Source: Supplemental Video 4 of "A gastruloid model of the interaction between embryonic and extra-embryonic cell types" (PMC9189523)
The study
The authors aggregate mouse embryonic stem cells (mESCs) with extraembryonic endoderm (XEN) cells, about 150 to 50 per aggregate, in N2B27 medium, and compare these "XEGs" with gastruloids made from mESCs only. Both receive the WNT activator CHIR99021 from 48 to 72 h after seeding.

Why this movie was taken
It is live imaging of one XEG after the CHIR pulse. The mESCs carry a Sox1-GFP reporter (green; SOX1 is a neural progenitor marker). No separate label for XEN cells is described. Grey appears to be transmitted light. Single panel, widefield microscope, one frame every 40 min for 24 h (72 to 96 h after seeding; 37 frames). No clock or scale bar is visible in the frames shown.

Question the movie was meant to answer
Does Sox1-GFP signal change during this day, where is it in the aggregate, and how are the labelled cells arranged?

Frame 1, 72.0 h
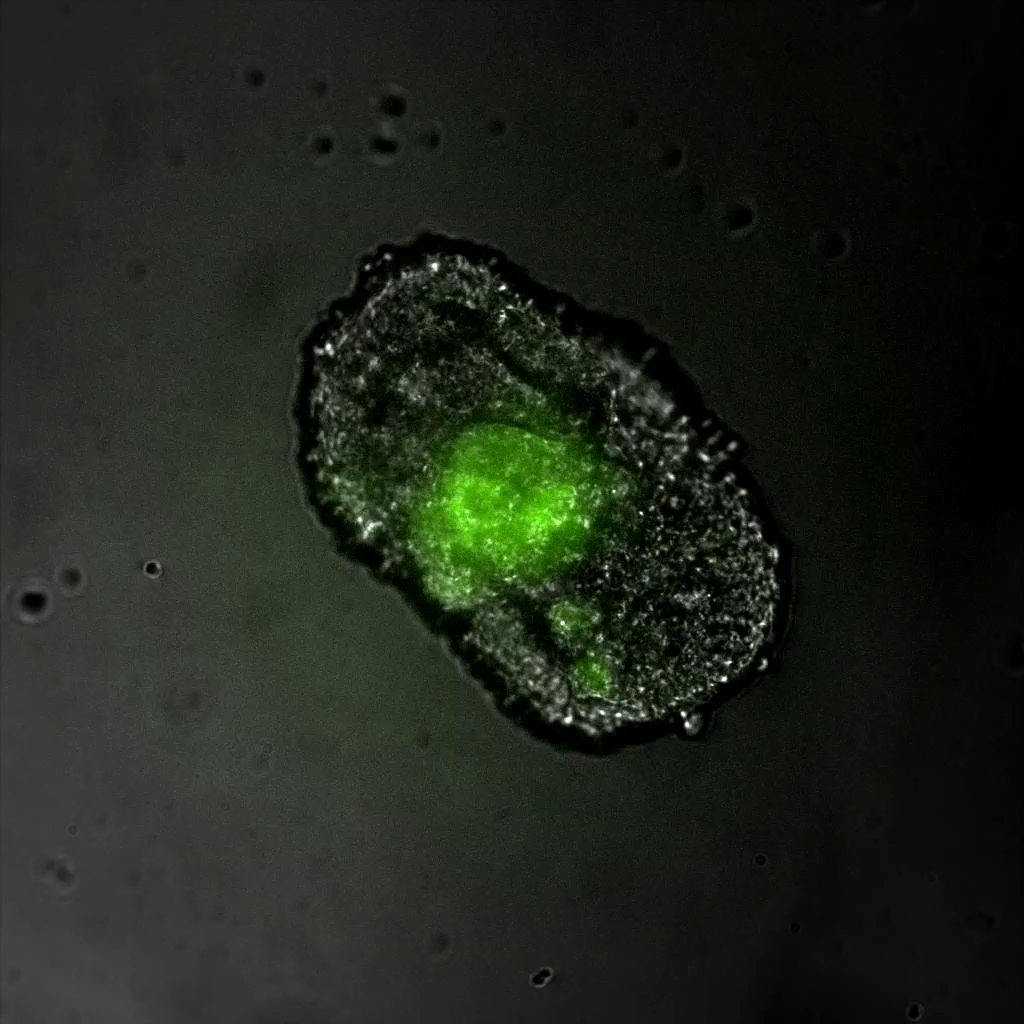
This aggregate combines two lineages of the early mouse embryo: mESCs, which can form the embryo's own germ layers, and XEN cells, which resemble primitive endoderm. In N2B27, mESCs leave pluripotency and, with little WNT, BMP or Nodal signalling, tend toward a neural fate. A CHIR pulse stabilises β-catenin and in gastruloids pushes many cells toward Brachyury-positive, primitive-streak-like states, with axial polarity and elongation following. XEN cells can alter that balance: related work shows that extraembryonic endoderm supplies basement membrane and WNT antagonists such as DKK1, which can favour epithelial neural tissue. The movie asks whether Sox1-GFP changes over the day after CHIR, and how the reporting cells are arranged.

At 72 h, some mESC descendants have already switched on Sox1, so neural commitment has probably begun despite the WNT pulse. These cells are clustered: one large domain lies centrally, reaching toward one flank, and two small foci sit nearby toward one end, while both ends are largely GFP-negative. The aggregate is already oval, though this alone does not establish a molecular axis. The GFP-negative tissue could be XEN cells or mESC derivatives without Sox1, and widefield blur hides whether the positive cells form an epithelium.

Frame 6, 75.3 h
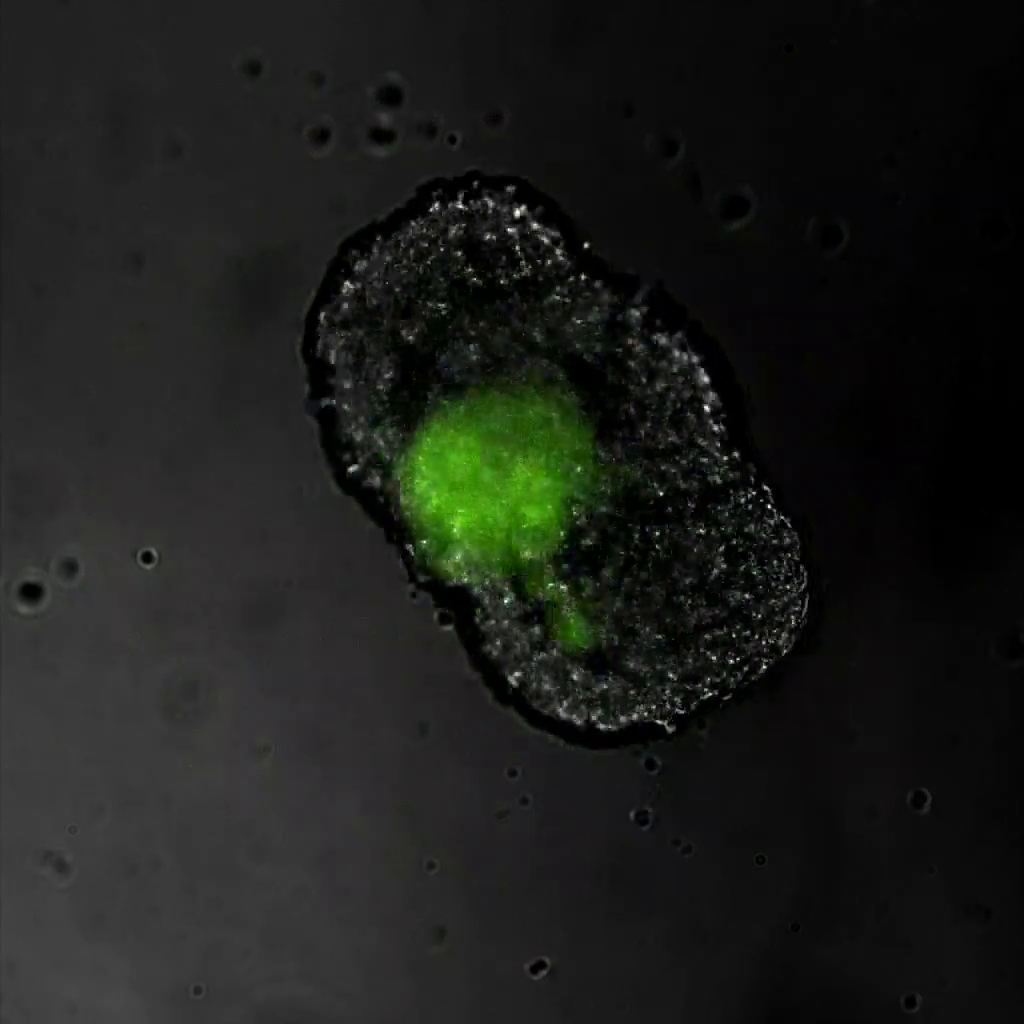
The Sox1-positive cells are consolidating into one coherent neural-like territory rather than spreading through the aggregate. Over these 3.3 h the main domain becomes rounder, more evenly labelled and more sharply bounded. The two small foci draw slightly closer to it, and by 75.3 h they form a narrow, nearly continuous strand joined to its edge. Like-with-like adhesion and tension at the boundary with Sox1-negative neighbours would produce this rounding; cells committing to neural fate elsewhere shift from E- to N-cadherin, which could contribute. New Sox1 expression in the intervening cells, or a slight tilt of the aggregate, could also close the gap.

The surrounding tissue stays largely Sox1-negative, so neural identity is not visibly recruiting the ends. The aggregate lengthens by about 7%, and a shallow notch begins on the flank opposite the domain, perhaps reflecting uneven growth or tissue tension. GFP is not brighter; it reads slightly lower, but the haze around the aggregate falls at the same time, so small intensity changes are unreliable.

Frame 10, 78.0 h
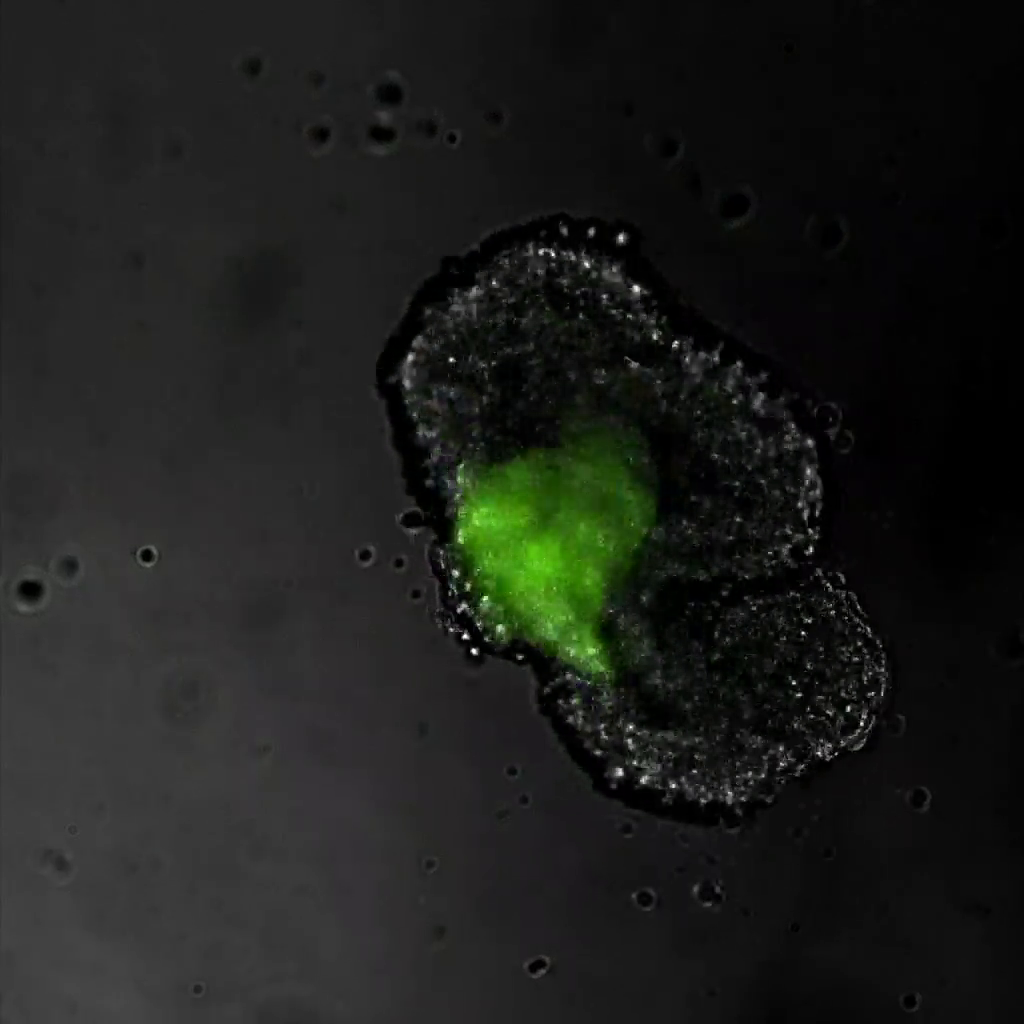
The Sox1-positive tissue is now one continuous territory, while the aggregate around it divides into two lobes. The strand thickens at its base by 76.7 h and is absorbed into a broad taper by 78.0 h, leaving a teardrop-shaped domain. This supports consolidation, but a lasting taper means that rounding by surface tension is not the whole story. Cells may be converging into the strand, or tissue at the waist may be stretching and squeezing the domain. On its inner side the domain also gains a dimmer shoulder, seen from 76.0 h, where Sox1-positive cells may express less reporter or lie deeper.

Meanwhile, the notch on the flank opposite the domain becomes a distinct furrow by 76.0 h and deepens into a dark cleft running inward, level with the domain's tip. The lobe beyond it stays Sox1-negative. Differential adhesion between cell states, or basement membrane laid down by XEN cells, could create such a boundary, but neither is labelled. Rounded cells or fragments loosen along the surface beside the domain, probably shedding or dying cells.

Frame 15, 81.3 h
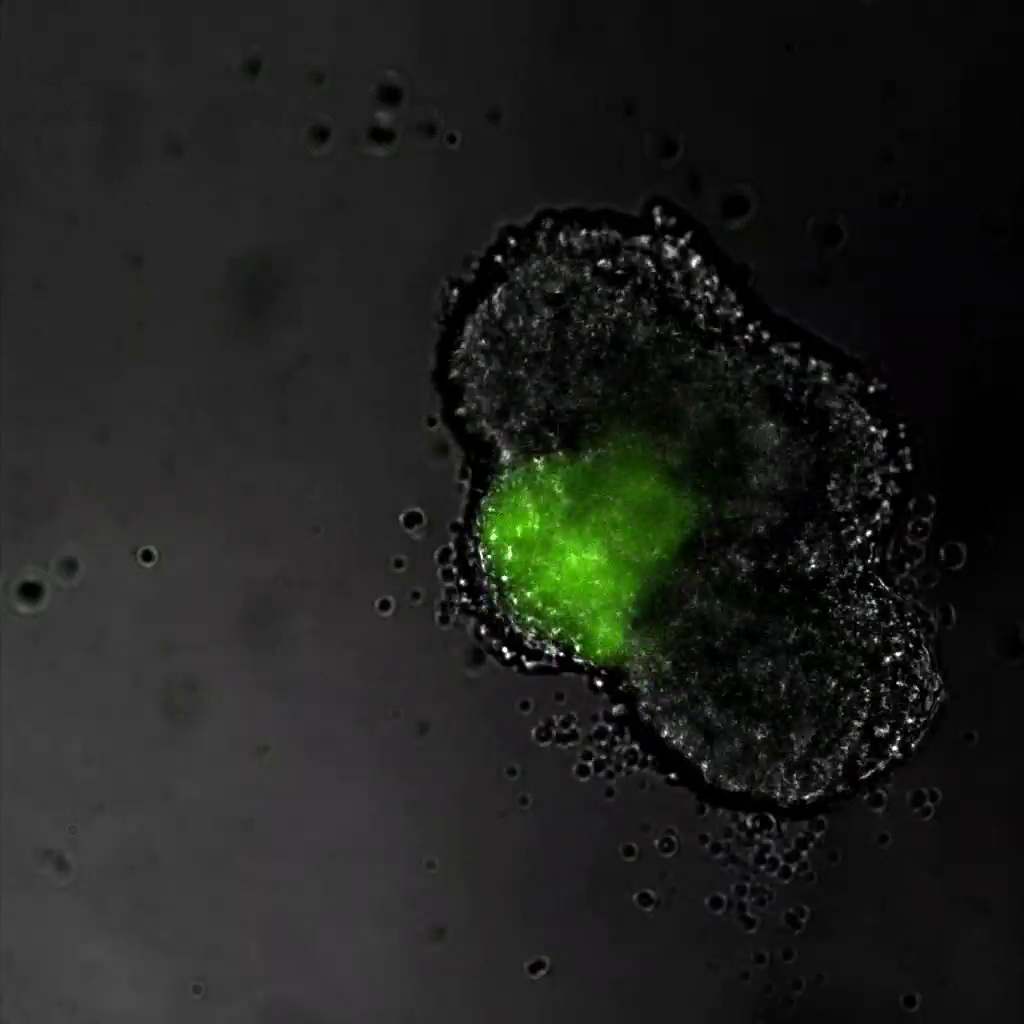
The Sox1-positive territory is becoming a compact bulge on its flank, while the aggregate keeps its two-lobed outline. The domain's taper shortens and broadens into a blunt corner, and the outline now dips on both sides of the domain. This favours cohesion among the neural-like cells, with tension along their borders, over continued stretching at the waist. Reporter signal is strongest toward the surface and weaker inward, perhaps because the inner part is thinner or out of focus. The ends remain largely Sox1-negative.

The dark line of the opposite cleft fades from about 80.0 h, but the notch where it met the surface remains, about as deep at 80.7 h as at 78.0 h. The lobes therefore have not visibly merged. Renewed adhesion may be sealing the inner part of the cleft, or a tilt as the aggregate shifts may have taken it out of view.

Rounded, GFP-negative cells or fragments accumulate outside the aggregate, especially from 80.0 h, including where no tissue had lain before. They are probably dying or poorly adherent cells being shed; their lineage is unknown.

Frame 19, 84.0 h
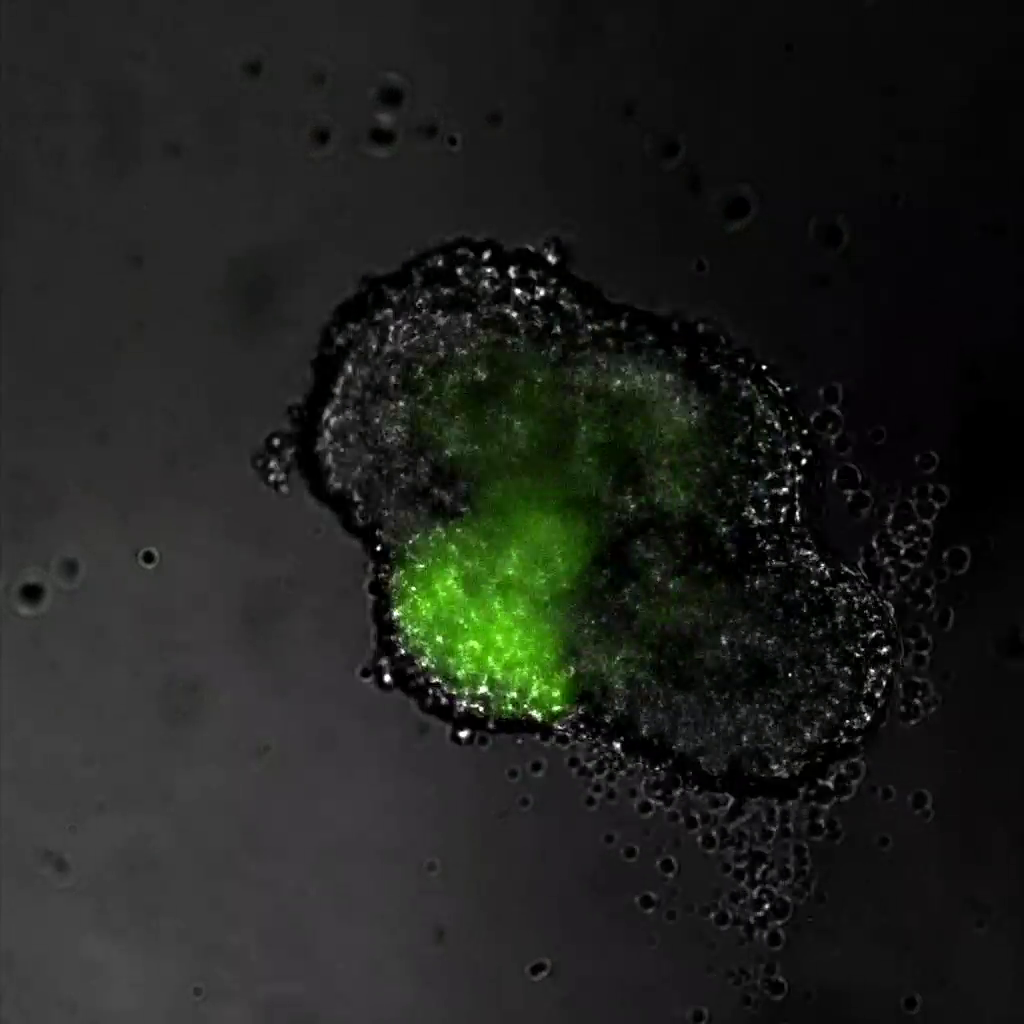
A weak Sox1-GFP signal now extends from the inner edge of the neural-like domain into one neighbouring lobe, so Sox1-positive cells may no longer be confined to the compact bulge. The signal climbs slowly from about 82.0 h, is a faint haze by 82.7 h and a broad, patchy area by 84.0 h, while the far end of the other lobe stays mostly negative. Cells there could be starting to express Sox1, perhaps as WNT activity falls after the CHIR pulse; the slow climb fits this. However, the haze spreads most between 83.3 and 84.0 h, just as the aggregate turns noticeably, so positive cells at another depth may also have come into view.

The bright domain keeps its sharp border with the other lobe, consistent with continued sorting or boundary tension. The aggregate shifts past stationary debris, so it is truly moving in the well. The opposite flank remains notched, so the two-lobed form persists. Loose rounded cells, probably shed, also become more numerous around that other lobe.

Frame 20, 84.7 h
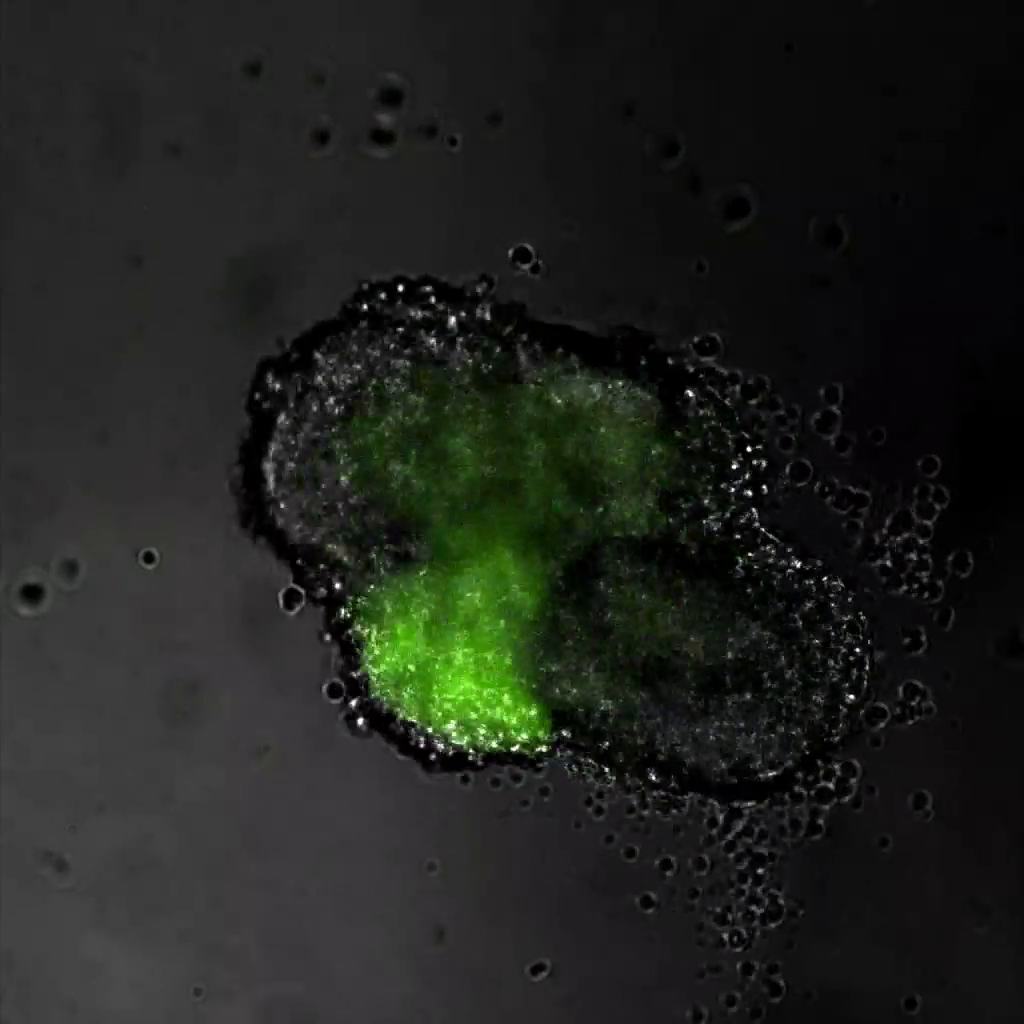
The weak Sox1-GFP territory persists and looks a little stronger and more even, filling most of the neighbouring lobe's interior and meeting the bright domain through a tapered neck. The other lobe remains mostly negative, with a clear curved border and only a very faint inner patch. Simple glare from the bright domain should spill into both lobes, so this asymmetry favours real reporter-positive tissue in or beneath one of them. It could be low Sox1 expression or bright cells lying out of focus. Because the signal has been climbing for more than two hours, gradual GFP production is plausible. The widest jump came with the turn and the aggregate shifts bodily again, so reorientation probably contributes to how much is seen.

The faint signal stops short of the lobe's outer end, leaving a largely negative rim that could be XEN cells or non-neural mESC derivatives. The bright domain keeps its shape, consistent with a cohesive tissue. More rounded cells are visible along the flank the aggregate moved away from, so some may be newly uncovered rather than newly shed.

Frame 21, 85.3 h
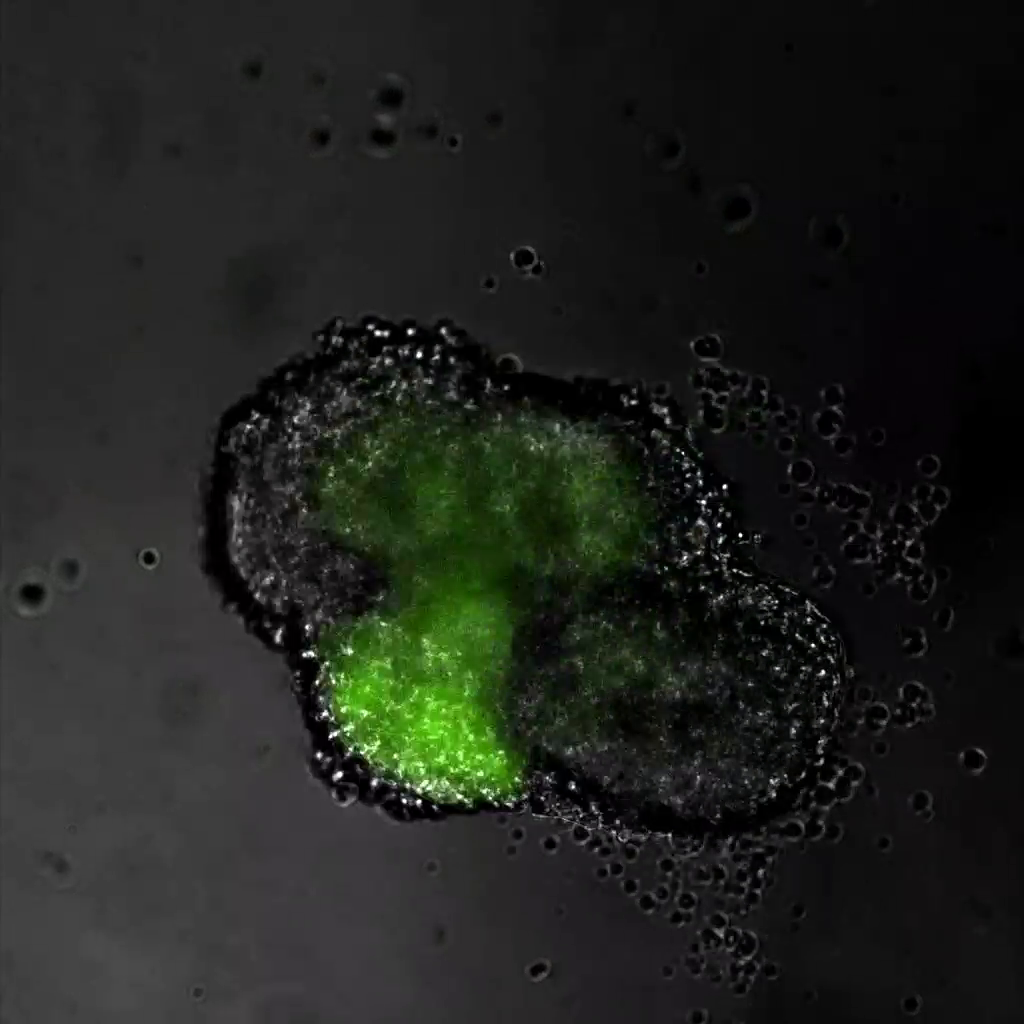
The weak Sox1-GFP territory holds its pattern while the aggregate slides bodily across the well. Because it travels with the tissue, still joined to the bright domain through the tapered neck and still bordered by a negative outer rim, it belongs to the aggregate rather than to uneven illumination. Its stability for a second interval weakens the idea of a fleeting tilt effect, but low expression and bright cells at another depth remain indistinguishable.

A rounded wedge of Sox1-negative tissue now stands out more clearly between the bright domain and the outer part of the weakly positive lobe, narrowing the apparent neck. The Sox1-positive tissue thus seems to wrap around negative tissue, perhaps through sorting between cell states, though slight rotation could sharpen this view.

Loose cells stay almost in place as the flank withdraws from them, and some come into view where tissue had lain, supporting uncovering rather than a burst of shedding.

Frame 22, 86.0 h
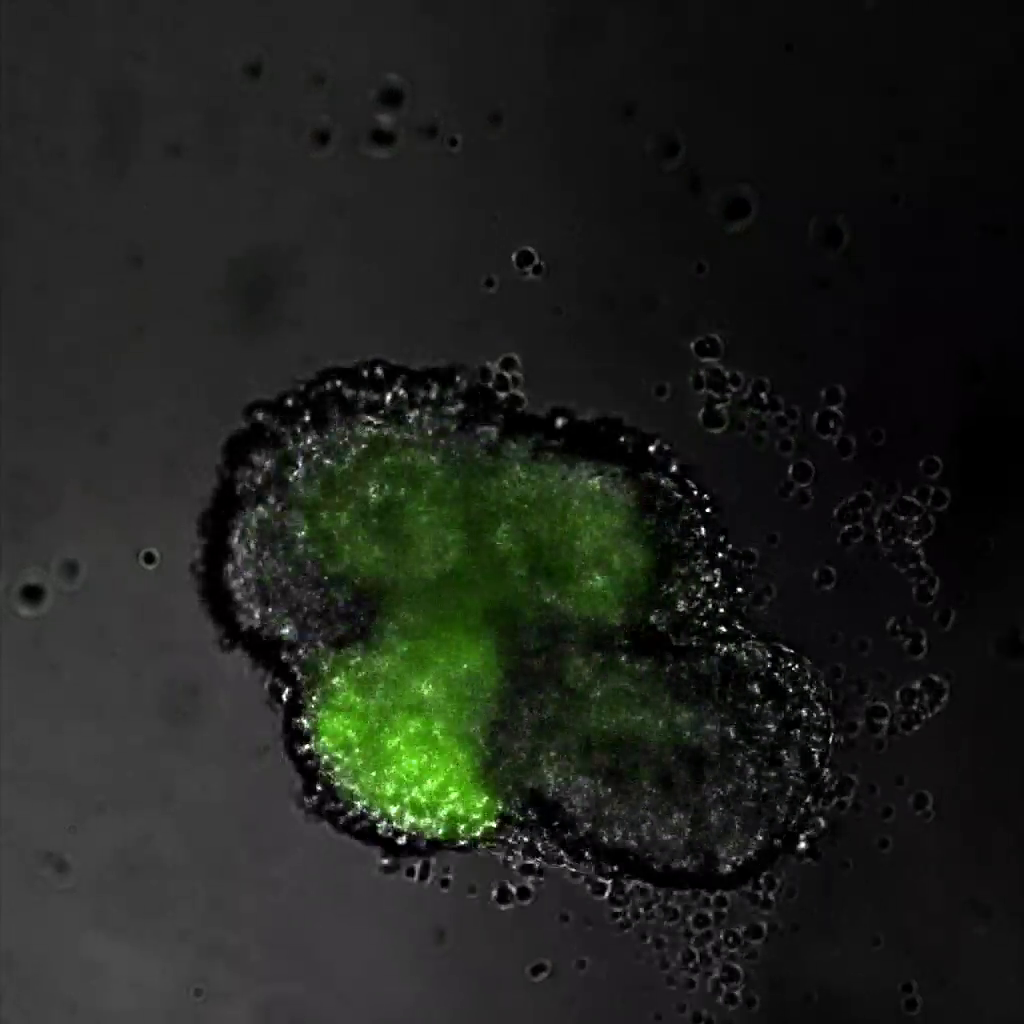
The weaker Sox1-positive territory is resolving into two rounded masses, so the neural-like tissue in this lobe may be organising into separate compact domains. A dimmer band now divides the patchy signal of 85.3 h, and the mass farther from the negative wedge has gained a clearer edge and somewhat stronger GFP. Both still meet the bright domain through the neck. Local cohesion among Sox1-positive cells would produce such rounding. They could be early epithelial masses, since XEN-derived basement membrane can promote epithelial organisation, but no lumen or cell polarity is resolved here.

The edges weaken glare as the explanation and favour real reporter-positive tissue. Continued GFP accumulation could contribute, yet the aggregate moves again and its outline changes slightly, so a shift in focus or tilt could sharpen masses already present.

The bright domain holds its shape and border. The other lobe shows only a faint internal patch, too weak to call new Sox1 expression.

